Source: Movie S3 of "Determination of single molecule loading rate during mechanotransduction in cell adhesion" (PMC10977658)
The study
The authors build DNA tension sensors that become fluorescent when a pulling force separates a quencher strand from a dye-labelled strand, and join two in series to study how quickly force builds on single receptor-ligand bonds in living cells.

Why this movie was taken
It applies the two-level sensor to a leukocyte type, human leukemia monocytes (THP-1), on glass carrying sparse sensors with an LDVP peptide ligand for integrin α4β1. No drug treatment is named for this movie. Single panel: red is dp16 (Atto647N, designed to switch on above about 16 pN), green is dp30 (Cy3, above about 30 pN), overlaid on the grey reflection interference contrast (RICM) image, in which close contact between cell membrane and glass looks dark. Yellow circles are added by the authors to mark the appearance of dp16 signal at spots that show both signals. Frames are 2.5 s apart; the printed clock runs from 0.0 to 372.5 s. Scale bar 10 µm.

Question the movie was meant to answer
Where and when do the red and green sensor signals appear relative to the cells and to each other?

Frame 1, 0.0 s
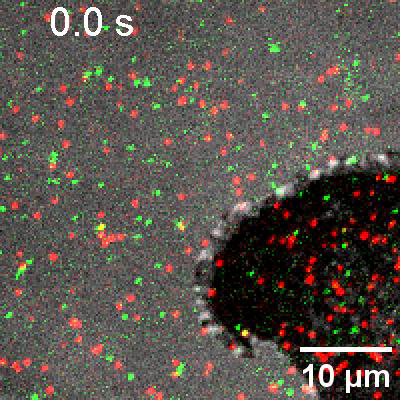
A THP-1 monocyte grips the glass through integrin α4β1, whose outer domain binds the LDVP peptide at the end of a DNA sensor. Inside the cell, adaptors such as talin normally link the integrin to flowing, contractile actin, so actin movement pulls on the bond. The two sensor units sit in series and carry the same force: dp16 should light up above about 16 pN and dp30 above about 30 pN. If both light up at one spot, the delay between them reports how fast force builds on that single bond.

The cell has already spread: its underside forms a broad zone of close contact, dark in RICM, with a few paler interior patches where the membrane probably sits higher. Its scalloped bright rim suggests small folds or protrusions held just off the glass, though a still cannot show whether this edge is advancing.

Both dp16 and dp30 puncta lie under the cell, but many also dot the cell-free glass, where this cell is not in contact. Those are probably sensors with missing or lost quenchers, or impurities; traces of earlier contact are also possible. A spot already lit is therefore not proof of pulling; the evidence must come from new spots appearing under the membrane. No dp16 event is circled yet.

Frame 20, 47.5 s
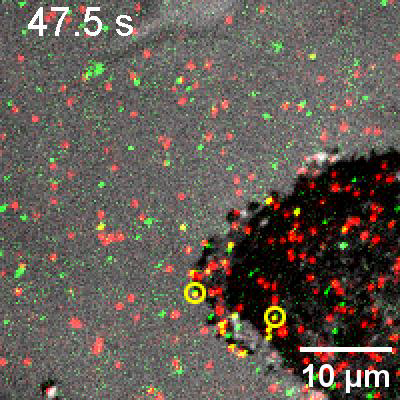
The monocyte is remodelling its margin, where it now loads many α4β1-LDVP bonds beyond the dp30 threshold. Sites carrying both signals appear first around the lower-left edge, by about 7.5 s, then multiply along the left edge by 32.5 s; near the margin they rise from about 1 to 8 per 100 µm², with fewer farther in. Cell-free glass shows no such build-up, and under the cell dp30 spots coincide with dp16 about five times more often than chance, so random overlap is unlikely to explain this cluster.

Much of the lifted rim gives way to small dark contacts, and the upper edge gains close contact. Meanwhile the broad contact zone recedes inward at the left end and pale gaps open at the lower left, so membrane there is lifting. The dual-signal sites lie among these remaining attachments. Retrograde actin flow or the strain of edge retraction probably supplies the pull; fibroblasts held through α4β1 on LDVP tethers show rapid actin flow (PMC9719539), but these frames cannot separate the two.

The two circled sites differ. At the outermost left edge dp16 is lit at 15 s and dp30 only at 47.5 s, about 0.4 pN/s if one intact sensor reports both. Under the cell's lower part, both dyes light within about one frame at 42.5–45 s, too fast to time.

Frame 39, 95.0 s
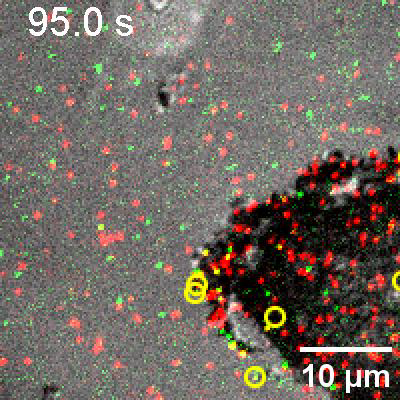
The monocyte now extends its upper margin while its lower-left side stays partly lifted. By 62.5 s, membrane at the upper edge has made close contact outside a pale pocket, so the cell probably attached ahead of a raised fold instead of sealing down continuously. Many dp16 spots line this upper margin, as expected if new α4β1 bonds are soon pulled, probably by actin flow.

Almost none of them carry dp30; most dual-signal sites still sit around the left end. Two more circles, at the left tip and the far right, are marked by 60 s. Another, beyond the lower-left lifted margin, is marked at 90 s, when both dyes brighten together; no close contact covers it, so cell pulling there is uncertain.

Signals also turn over. The circled interior site shows both dyes at 47.5 s, only dp16 from 52.5 to 62.5 s, and neither after. Bleaching or final bond rupture could explain this, and spots on bare glass disappear too, so loss does not report falling force.

A second cell is probably making its first touch. Ahead of a pale round body sharpening above the glass, a small patch of close apposition appears abruptly at 72.5 s, about 2 µm across, and condenses into a compact contact by 85 s. From 90 s a bright ring opens under the body itself, where the membrane is coming near the glass.

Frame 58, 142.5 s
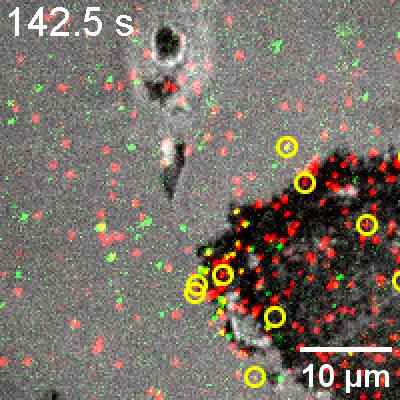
The second cell is now landing beside the spread monocyte. Beneath the pale round body, a close contact opens inside its bright ring by 105 s, the older small patch branches at about the same time and broadens by 127.5 s, and a separate contact starts as a dark speck at 127.5 s and lengthens toward the spread cell from 132.5 s. It thus touches down at several points, probably through surface projections, before any continuous zone forms. A new dp16 spot lights abruptly in the middle patch at 137.5 s, a hint of early α4β1 pulling, though other lit sensors were already nearby.

The spread monocyte holds its outline while its interior contact turns patchier, so the membrane there probably rises slightly. From about 120 s, dual-signal sites extend from the left end up the adjoining margin, showing that bonds there also pass dp30's threshold; one interior site is lit at about 115–130 s and gone by 135 s.

Four circles are added. One lies on cell-free glass: dp16 lights there at 140 s and dp30 one frame later, so a dp16-first sequence can occur without visible close contact.

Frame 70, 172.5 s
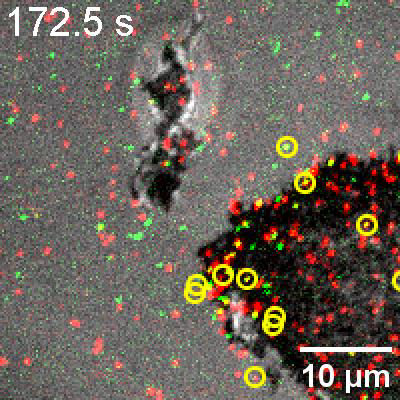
The second monocyte is turning its scattered touchdown points into an adhesive footprint. Its middle and upper contacts merge by about 162.5 s, and the lower contact, broadening toward the spread cell from 152.5 s, joins them through a narrow neck by 172.5 s. In the lower contact, new dp16 spots light at its edge at 147.5 and 157.5 s, so some new α4β1 bonds are probably already pulled past 16 pN; two other spots there were lit on the glass before contact arrived.

Under the spread monocyte, pale pockets near the upper edge and left interior seal into close contact, while the lower-left gap persists. At a site inside the left end, dp16 is lit at 147.5 s and dp30 appears at 167.5 s. If both report one intact sensor, force rose from about 16 to 30 pN in some 20 s, or 0.6–0.8 pN/s. An upper-margin site lit for dp16 at 140 s takes the same time, and another at the left end takes 12.5 s, about 1.1 pN/s, consistent with gradual loading. A right-interior site also gains dp30, but only about 50 s after its circle and after earlier on-off dp16 signals, so it may not be one sensor.

The circled site on cell-free glass keeps both dyes, although dp16 fades late, so signal order alone does not prove cell pulling.

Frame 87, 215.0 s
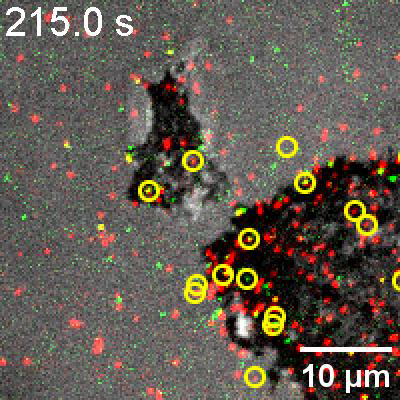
The second monocyte is now polarising: its contact withdraws about 1 µm at the end away from the spread cell and advances toward it. The narrow neck widens into one continuous column by 187.5 s while the uppermost patch shrinks back. At about 200 s a bright fold rises at the facing margin; by 207.5 s a dark-rimmed lobe encloses it, and by 215 s patchy contact fills much of that area. This resembles a lamellipodium, probably pushed out by actin polymerisation, touching down ahead of raised membrane.

Its α4β1 bonds now pass both thresholds: an interior site gains dp16 then dp30 at 182.5–185 s. Of its first two circled sites, marked at 187.5 and 195 s, the second shows dp30 at 197.5 s, one frame after dp16; one intact sensor would then have loaded at 2.8 pN/s or faster. The first carries no dp30 yet. A spread-cell site circled at 187.5 s takes about 5 s, roughly 2–6 pN/s given the frame interval. These are faster than the sites timed earlier in the spread cell, so loading probably varies widely between bonds.

Under the spread monocyte, the lower-left gap narrows to a compact raised pocket. On cell-free glass, the circled dp30 signal disappears by 207.5 s.

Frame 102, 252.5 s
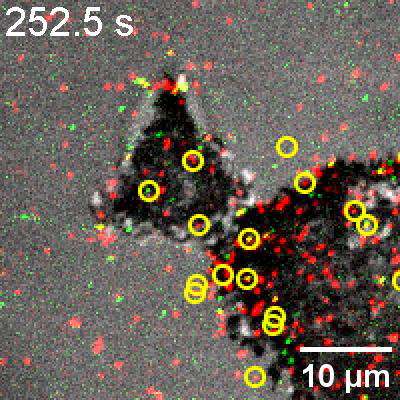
The second monocyte has built a broad front against the spread cell and drawn its opposite end into a tapering tail, narrowing it while the tip stays in place. The front advances by repeated lobes: a pale, rimmed fold reaches the spread cell by about 235 s and then fills with close contact, while another lobe spreads sideways at the free corner from 235–240 s. By 252.5 s the footprint is triangular. Actin polymerisation probably drives these folds, with adhesion following.

At the tail tip dp16 spots crowd together and dual signals brighten by 245–252.5 s beside membrane that looks lifted, so α4β1 bonds there probably resist rear withdrawal. Dual sites are few, so this is a local pattern, not a cell-wide shift. One front site is circled for dp16 at 240 s, in freshly sealed contact, without clear dp30 yet.

Of its earlier circled sites, one shows dp30 for a single frame at 220 s, which could be a blink or noise; the other keeps dp30 after dp16 drops out at 230 s, probably because the dyes bleach independently. A spread-cell site circled for dp16 at 215 s gains dp30 at 227.5 s, about 1.1 pN/s.

Under the spread monocyte, the contact around two circled interior sites keeps loosening, most visibly from about 235 s.

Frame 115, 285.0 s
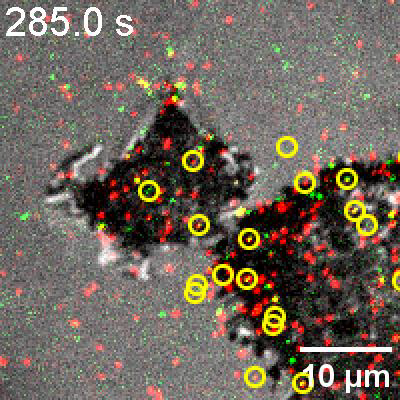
The second monocyte is migrating: its front widens sideways while its tail begins to let go, so the spread cell no longer sets its only direction of advance. At the corner away from that cell, folds rise and fill in from about 257.5 s. By 285 s close contact there has gained about 4 µm, with thin raised ruffles and patchy contacts ahead of it. The opposite corner also gains patchy contact, and a pale interior pocket seals.

The tail contact narrows and withdraws only about 1 µm, mostly after 270 s, leaving dual-signal spots on bare glass while dp16 stays bright at the retreating tip. This is consistent with rear bonds resisting withdrawal, and shows that cells can leave lit sensors behind. Myosin contraction may help the retreat, but nothing here reports it.

New contact gains dp16 spots, but few with dp30, so its younger α4β1 bonds have probably seldom passed 30 pN.

Under the spread monocyte, two sites are newly circled. The upper-margin one, lit for dp16 at 270 s, shows dp30 at 285 s; one in the lower part, lit at 262.5 s, shows dp30 at 280 s. Single intact sensors would have loaded at about 0.7–1.1 pN/s.

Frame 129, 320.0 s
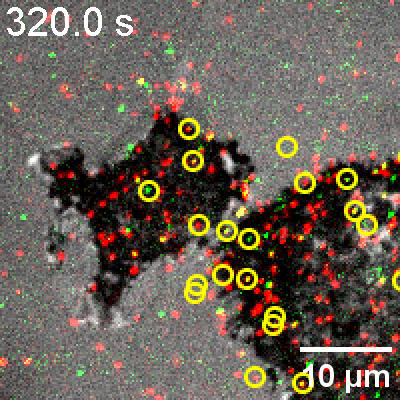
The second monocyte now probes away from the spread cell with separate arms rather than one broad front. A thin lobe leaves its lower edge at about 290–295 s, first only loosely apposed behind a bright, lifted rim. Close contact fills it by 315 s, making a tapered arm roughly 8 µm long. At the neighbouring corner, ruffles also seal into a second arm. Between them a separate island of close contact appears at about 295 s, where a raised fold probably touched down ahead of the cell body. The margin between the arms bows inward, probably because cortical tension pulls the edge taut between anchored points.

The tail meanwhile makes its largest withdrawal, about 2–3 µm, mostly between 292.5 and 307.5 s, then stalls. It leaves a crowd of dp16 spots on the glass, so rear release and front extension coincide.

The new arm gains little dp16 so far, and a dual-signal spot sits at its base from about 307.5 s, although dp16 was lit there on bare glass long before. Dual signals also gather at the margin facing the spread cell. Two more sites are circled at 305 s, and both gain dp30 within one frame of dp16, too fast for this frame rate to time.

One circled site loses dp30 at 307.5 s and regains it at 310 s. Dye blinking is probable, so earlier brief losses need not have been bleaching.

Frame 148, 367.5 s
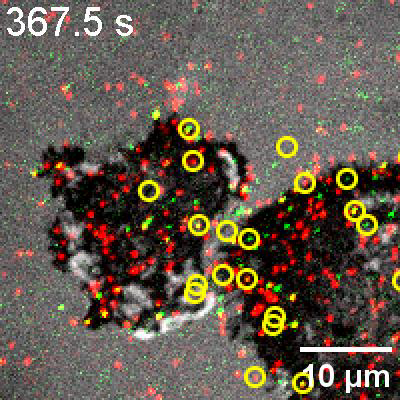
The second monocyte joins its separate arms into one broad front by pushing membrane across the bays between them. From 322.5 s, a narrow strip of close contact appears in the lower bay, apart from the main footprint, and darkens by 327.5 s. A pale sheet with a raised bright rim surrounds it by 335 s and reaches from the arm toward the spread cell by 345 s. Contact then fills in from the arm, strip and cell body, leaving lifted pockets. The bay on the other side of the arm also partly closes. Actin polymerisation probably pushes the sheet out faster than α4β1 can bind it down.

The lower arm now bears stronger pulling: its dp16 spots rise from about two to nine, and two dual signals by 352.5 s become four by 367.5 s. At one of these sites dp16 lights at 327.5 s and dp30 at 350 s, about 0.6 pN/s if one intact sensor reports both; at another dp30 follows within about 5 s, and at a third both light in the same frame. High load is thus reaching newer adhesions at uneven speed, as the tail retreats only about 1 µm.

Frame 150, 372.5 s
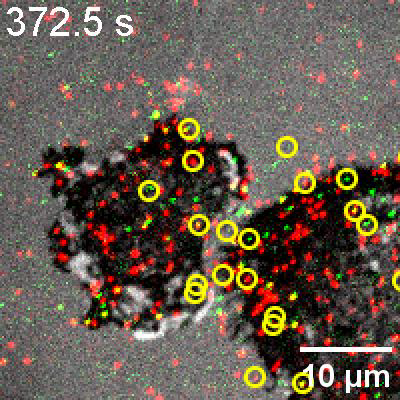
The second monocyte is still binding down the sheet it pushed across the lower bay, without extending its edge appreciably. Close contact spreads behind the raised rim, which thins and breaks near the spread cell, and a pale pocket shrinks beside two circled sites. On the flank away from the spread cell, a ring-like lifted fold instead becomes a solid pale patch, so sealing is not uniform. The spread cell barely changes.

Many dp16 spots persist under both cells and only about one in five carries dp30, probably because many bonds break, or are still loading, before 30 pN. dp30 strengthens at one circled interior site of the second cell and disappears from one under the spread cell; blinking or bleaching could explain both.

No circle is added. Over the movie, dual signals crowded the spread cell's margin early and later appeared at the second cell's tail and new arm, but by now their density differs little between margin and interior. The delays ran from under one frame to about 30 s, or roughly 0.4 pN/s to above 2.8 pN/s. This broadly overlaps the 0.5–4 pN/s reported for integrins with this sensor (PMC11950791), though lit sensors on bare glass keep individual estimates uncertain.

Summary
THP-1 monocytes hold LDVP through integrin α4β1. Actin flow, edge movement and contraction probably pull these bonds, lighting dp16 above about 16 pN and dp30 above about 30 pN. One monocyte is already spread at 0 s. By 47.5 s its left margin has lifted in places and gathered dual-signal sites; its upper edge then seals down, and it later mostly remodels in place.

A second monocyte first touches the glass at 72.5 s, adds separate contacts from about 105 s and merges them into one footprint by 187.5 s. It polarises toward its neighbour by 215 s and is triangular, with a tail, by 252.5 s. The tail withdraws slowly to 285 s and fastest at about 292.5–307.5 s, leaving lit sensors on the glass, while arms extend by 320 s. A membrane sheet crosses the bay between arm and body from about 335 s and is still sealing at 372.5 s. Membrane thus repeatedly advances before it adheres, and dp16 signals generally gather in new contacts before many dp30 signals do.

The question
This movie answers it partly. Where: dp16 spots accumulate widely under both cells, while dual signals crowd the spread cell's left margin (47.5 and 142.5 s), appear in small numbers at the second cell's tail (245–285 s) and later in its lower arm (352.5–372.5 s). By the end they are spread almost evenly between margin and interior. Under the cells about 40% of dp30 spots coincide with dp16, against 6–9% expected by chance. When: dp16 appears in contact formed only seconds to tens of seconds earlier. Where both dyes turn on at one site under the cells, dp16 usually comes first, about a third light within one frame of each other, and dp30 rarely leads. Most circled sites gain dp30 within 0–32.5 s, giving about 0.4 pN/s to above 2.8 pN/s if one intact sensor reports both; the fastest are too quick to time at 2.5 s per frame. Spots lit on bare glass from 0 s, blinking, bleaching and crowding of dp16 limit this. One circled site on cell-free glass also gained dp16 then dp30 within one frame, so order alone does not prove pulling.

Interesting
1. The retreating tail leaves a cluster of lit sensors on glass (285–372.5 s). Rear α4β1 bonds may resist withdrawal until they rupture, or the cell may shed membrane carrying integrin. I am confident of the trail, unsure of the cause. In fibroblasts, myosin II accounted for about a third of 33 pN LDVP tether ruptures and none at 12 pN (PMC9719539), so myosin inhibition should spare dp16 more than dp30; a membrane or α4 label would test shedding.

2. The second cell pushes lifted folds and sheets outward, then seals them from several points (200–215 and 335–372.5 s). Protrusion may outrun α4β1 binding. I am confident of the sequence, moderately so of the reading. Arp2/3 inhibition should reduce the sheets, perhaps without reducing pulling, since in fibroblasts it did not significantly reduce tether rupture whereas formin inhibition did (PMC9719539). Sparser LDVP should delay sealing if binding is limiting.

3. The second cell advances toward its neighbour, yet a pale strip of looser apposition still separates much of their close contacts at 372.5 s. Contact repulsion or simple crowding could explain it; a directed approach is only a guess from one pair. Tracking many pairs and isolated cells, with membrane labels, would test this.

